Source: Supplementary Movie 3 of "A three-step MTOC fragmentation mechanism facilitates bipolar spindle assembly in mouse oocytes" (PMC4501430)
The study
Mouse oocytes lack canonical centrosomes and nucleate spindle microtubules from several MTOCs. The authors film MTOCs in live oocytes released from prophase arrest and test how motor proteins and a kinase affect them.

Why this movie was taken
It tests the pool of the motor dynein recruited to the nuclear envelope by the adaptor BicD2. Both oocytes express EGFP-Cep192 (green, MTOCs) from injected mRNA. The left one also expresses mCherry-BicD2 (magenta); the right one expresses mCherry-BicD2-CT (magenta), a dominant-negative form that cannot bind dynein/dynactin. Overlap of green and magenta looks white. Each frame is a confocal projection of 25 sections, 1.5 µm apart. The printed clock is in minutes from nuclear envelope breakdown (time 0) and runs from -70 to 0 over 8 frames, about 10 min apart. No scale bar is visible in the frames shown.

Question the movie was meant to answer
Where is each BicD2 form over time, and do the shape, number and position of the MTOCs change before nuclear envelope breakdown, and differently in the two oocytes?

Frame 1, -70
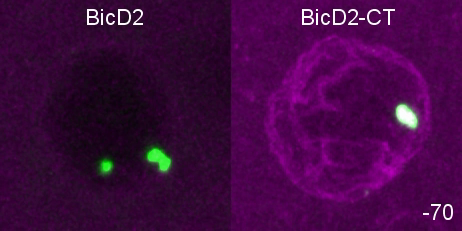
Each oocyte is leaving prophase arrest with its nucleus intact and its MTOCs still compact, 70 minutes before the envelope breaks down. These MTOCs are clusters of pericentriolar material without centrioles, marked here by Cep192, and they must be divided and distributed to build a bipolar spindle. In other cells, BicD2 docks on the nuclear pore protein RanBP2 in G2 and recruits dynein-dynactin [PMC2850381], which walks toward microtubule minus ends. Dynein anchored this way could pull on microtubules rooted in an MTOC and stretch it along the envelope. BicD2-CT should occupy the docking sites without bringing the motor, so the comparison tests whether this dynein reshapes MTOCs.

Full-length BicD2 is still diffuse in the cytoplasm, leaving the nucleus as a dark area with no clear rim. Little has docked, probably because the protein is autoinhibited or its pore sites are not yet primed. BicD2-CT, lacking the N-terminal region, already coats the envelope and outlines what are probably its folds. It also overlaps the MTOC strongly, whereas the very bright Cep192 of the BicD2 oocyte shows almost no such overlap, so bleed-through alone is an unlikely explanation. The BicD2 oocyte has one small round MTOC and a larger two-lobed one, perhaps two touching; the BicD2-CT oocyte has one compact oval and a tiny, faint Cep192 focus at the nuclear margin well away from it. None shows stretching along the envelope.

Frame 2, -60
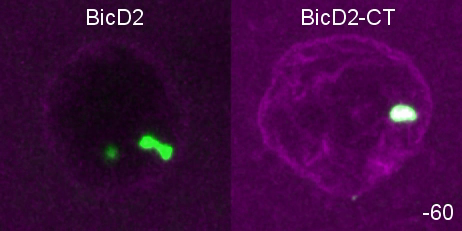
In the BicD2 oocyte, the larger MTOC is starting to be drawn out. Its two lobes have moved apart, making it roughly a third longer, yet a narrower bridge of Cep192 material still joins them. That favours one cohesive mass under tension over two touching MTOCs, which could simply have separated. BicD2 is meanwhile beginning to dock, as a very faint rim now edges the nucleus. The first recruited dynein may already be pulling on microtubules from opposite sides of the MTOC, but timing alone cannot show this; endogenous BicD2 or a kinase loosening the material could also contribute. The small MTOC has dimmed without stretching, having either lost Cep192 or drifted toward the edge of the imaged depth.

The BicD2-CT oocyte keeps its envelope coat, and its main MTOC has turned without changing length or width, while the tiny focus stays at the nuclear margin. This early difference fits a need for envelope dynein, though the two main MTOCs also started with different shapes.

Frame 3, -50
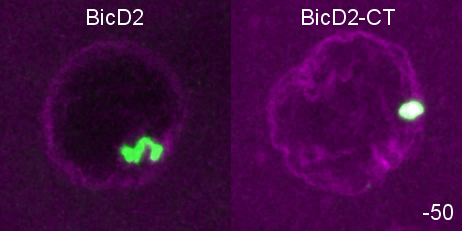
In the BicD2 oocyte, dynein adaptor is now loading onto the envelope, as the barely visible rim has become a distinct, nearly continuous ring. The ring is strongest where it passes the MTOC, so BicD2 already gathers there; dynein carrying it toward the minus ends of microtubules rooted in the MTOC could do this. Over the same interval, the large MTOC has become a bent, multi-lobed ribbon, with its Cep192 still continuous. Its end-to-end span has grown by only about a sixth, but its path is longer and winding. A single opposed pull should straighten it, so dynein probably tugs at several points in different directions along the envelope, on material soft enough to deform.

The small MTOC is no longer separate. It may have fused with the ribbon, whose new lobe lies toward its former position, or left the imaged depth. Fusion would explain part of the new shape and added material, so not all of this is stretching.

The BicD2-CT envelope remains coated but looks more indented, while its main MTOC is still a compact oval, now at the nuclear margin. Docking sites occupied without dynein thus still coincide with an undeformed MTOC.

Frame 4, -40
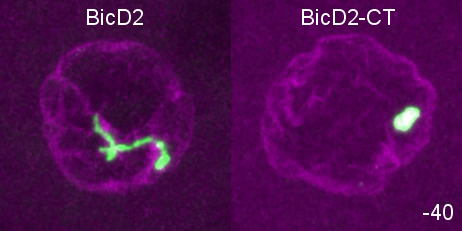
Envelope-anchored dynein is now probably pulling hard enough to draw the MTOC out. In the BicD2 oocyte, the thick ribbon has become thin, branched strands spanning about twice the distance, the largest shape change so far. Several arms radiate from one junction, supporting pulls in multiple directions. Near the margin the Cep192 signal falls to about half along a short stretch, but the strand is unbroken, so material is becoming uneven without yet having separated.

BicD2 has loaded further: the rim is brighter and internal folds now show, with local enrichment beside the strands. One arm points along a fold, as if tracking it. In somatic cells, dynein pulling on microtubules can indent the envelope, and the same reaction force may act here. Yet the BicD2-CT envelope is also folded, so folding alone does not demonstrate dynein force.

The BicD2-CT MTOC has tilted and lies slightly inside the nuclear outline, perhaps through nuclear rotation, but remains one compact mass. The divergence between the oocytes is now much stronger than their initial shape difference.

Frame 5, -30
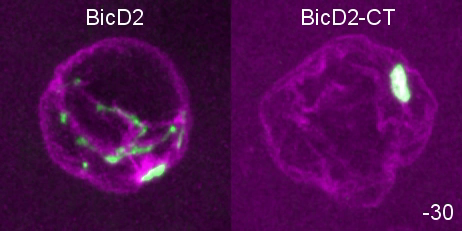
The MTOC in the BicD2 oocyte is now breaking up as its material spreads over the envelope. Its branched strands have become a chain of small foci joined by thin Cep192 threads, with several apparently separate foci reaching the opposite side of the nucleus. Thinning between beads suggests that stretched material is failing at weak points, though faint links could go undetected. Many pieces lie along BicD2-rich folds, as expected if anchored dynein is pulling them.

The breakup is uneven: one large, bright mass remains at the margin, probably the thick end of the earlier strand, perhaps enlarged by fusion. BicD2 is strongly enriched on its nuclear side and fans inward beyond the Cep192, so bleed-through is unlikely. Dynein carrying BicD2 toward microtubule minus ends could concentrate it there.

The BicD2-CT MTOC has lengthened into a short rod and shifted along the margin, but stays unbranched and whole. Residual dynein, another motor or a change in tilt could explain this, so blocking recruitment may not abolish all deformation.

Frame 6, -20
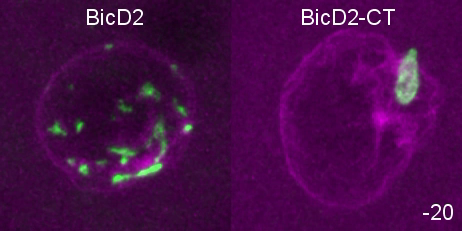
The MTOC in the BicD2 oocyte is completing its change from connected strands to scattered fragments. Most threads between the beads have gone, leaving about a dozen or more separate Cep192 foci spread widely over the nucleus, some near its far margin. The large remnant is now yielding too: it has drawn into two pieces joined by a thin bridge, with a strand arching away, which repeats the stretch-then-thin sequence seen earlier.

BicD2 is meanwhile leaving the envelope: its rim has faded sharply and the folds are no longer evident, although enrichment persists beside the remnant. Cytoplasmic signal has not dropped, so release is likelier than bleaching, though unfolding could also dilute the rim. Fragments may therefore stay dispersed without strong BicD2 loading.

BicD2-CT remains on its envelope, now folded mainly near the MTOC. That MTOC has become longer, dimmer and tapered, its tip projecting outside the nuclear outline, yet remains whole. Its material may be loosening without envelope dynein to spread it.

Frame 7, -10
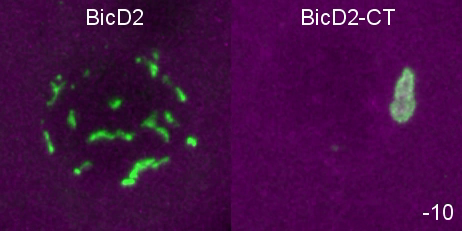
Both BicD2 forms have now left the nuclear envelope: the weak BicD2 rim and the strong BicD2-CT coat have each vanished. Because BicD2-CT cannot bind dynein, its release points to loss of the docking sites, probably as pore complexes are phosphorylated and dismantled. The former BicD2-CT nucleus now nearly matches the cytoplasm, so the barrier may already be leaking, while the BicD2 nucleus remains about a third darker and so still excludes the protein.

The BicD2 oocyte's Cep192 pieces stay dispersed, several lying along the former nuclear margin, so their spread outlasts visible BicD2 loading. The remnant has parted from its long arching strand and its two pieces are now a segmented chain, while some other pieces form longer strands than before, so local rejoining may accompany further stretching. BicD2 is no longer enriched beside the remnant.

The BicD2-CT MTOC is pear-shaped but still one mass. A faint separate focus lies within the former nuclear area. A similar focus sat at the nuclear margin until -40 and then faded from view, so this is probably the same small MTOC back in the imaged depth, though a new fragment cannot be excluded. BicD2-CT still overlaps the main MTOC, but less strongly than before.

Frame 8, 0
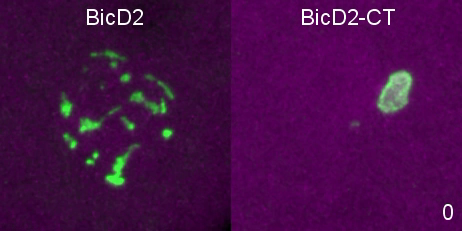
The nuclear barrier has now failed in the BicD2 oocyte too: its darker interior has filled to at least the cytoplasmic level, as expected at envelope breakdown. Its Cep192 fragments remain separate and scattered, but the array has narrowed by roughly a quarter along one axis. Several pieces have become thick bodies with thin tails. Losing the envelope probably frees them from the surface that held them apart, while new microtubules may draw them inward; the tails could be material still being stretched or retracting.

The BicD2-CT MTOC has shortened into a broad oval of nearly unchanged area, with a Cep192-bright edge, so its earlier lengthening was not progressive stretching; recoil or a change in tilt could explain this. The faint focus persists and lies closer to the main mass, perhaps drawn in now that the envelope is gone.

At breakdown, the pericentriolar material is thus a dozen or more distributed pieces in one oocyte and one dominant mass in the other. This supports envelope dynein dispersing MTOCs beforehand, though only one oocyte per condition is shown, and a companion control oocyte labelled as delayed also reaches breakdown with its MTOC undivided.

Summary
Anchored to the nuclear envelope by BicD2, dynein can pull on microtubules rooted in MTOCs, stretching the pericentriolar material until it divides. Forces, microtubules and dynein itself are inferred here.

At -70, full-length BicD2 was cytoplasmic and the Cep192-marked MTOCs compact. A faint envelope rim appeared at -60 as the larger MTOC began elongating. By -50, BicD2 formed a clear ring, strongest beside the MTOC, which had become a bent ribbon; unbroken branched strands followed at -40, then beads joined by threads at -30, many along BicD2-rich folds. By -20, a dozen or more pieces were dispersed while BicD2 was already fading from the envelope. They remained scattered at 0, in a somewhat narrower array.

BicD2-CT, which should occupy docking sites without bringing dynein, coated the envelope from -70 to -20 and was gone by -10. Its MTOC lengthened, tapered and then broadened, but remained one dominant mass. A tiny second focus was present at the nuclear margin from -70 to -40, faded, and a focus was visible again at -10 and 0.

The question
The movie answers the descriptive question clearly. Full-length BicD2 loads onto the envelope between -60 and -30, then leaves; BicD2-CT is there from the start and disappears between -20 and -10. The MTOCs diverge clearly from -50 onward: with BicD2 they stretch, fragment and spread (-50, -30, -20), whereas with BicD2-CT one mass changes shape without dispersing (-30, -20, 0).

It answers the causal question only partly. The contrast supports a requirement for BicD2-recruited dynein, but there is one oocyte per condition, the starting MTOCs differed, and neither dynein nor microtubules are labelled. BicD2-CT might also disturb other BicD2 partners. Companion movies of oocytes without either construct show how much MTOCs vary: in Movie 1 several MTOCs are dispersed by -20; in Movie 2 one stays compact until about -32 and then becomes a long ribbon; in Movie 7, labelled as delayed, one is still undivided at 0. Stretching therefore does not need added BicD2, and an undivided MTOC at breakdown is not by itself diagnostic of BicD2-CT.

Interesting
First, the BicD2-CT MTOC more than doubles in projected area between -70 and 0, and its peak brightness falls abruptly at -20, ending with a Cep192-bright edge. Loosening may therefore be separable from dispersal. Companion Movie 4 supports this: an MTOC in nocodazole also expands and dims from about -20, but stays compact when PLK1 is inhibited as well. Active PLK1 appears on mouse oocyte MTOCs about 20 minutes before breakdown [PMC4319955]. The expansion is clear; the shell-like organisation is tentative. Inhibiting PLK1 in BicD2-CT oocytes, with super-resolution of several MTOC proteins, would test this.

Second, full-length BicD2 loses about three quarters of its envelope signal between -30 and -20, while BicD2-CT loses only about a third. Dynein might carry full-length BicD2 off toward MTOCs, consistent with its enrichment beside them from -50, or docking may be regulated differently. The order is clear in this pair, but each oocyte's time zero is known only to about 10 minutes, and the mechanism is uncertain. Photoactivating envelope BicD2, with and without dynein inhibition, would distinguish these.

Third, the BicD2-CT envelope is deeply folded beside its MTOC at -20. Microtubule pushing or motors anchored by another route could deform it, although folds existed from -70. I have low confidence; nocodazole and LINC-complex disruption, with microtubules labelled, would test it.

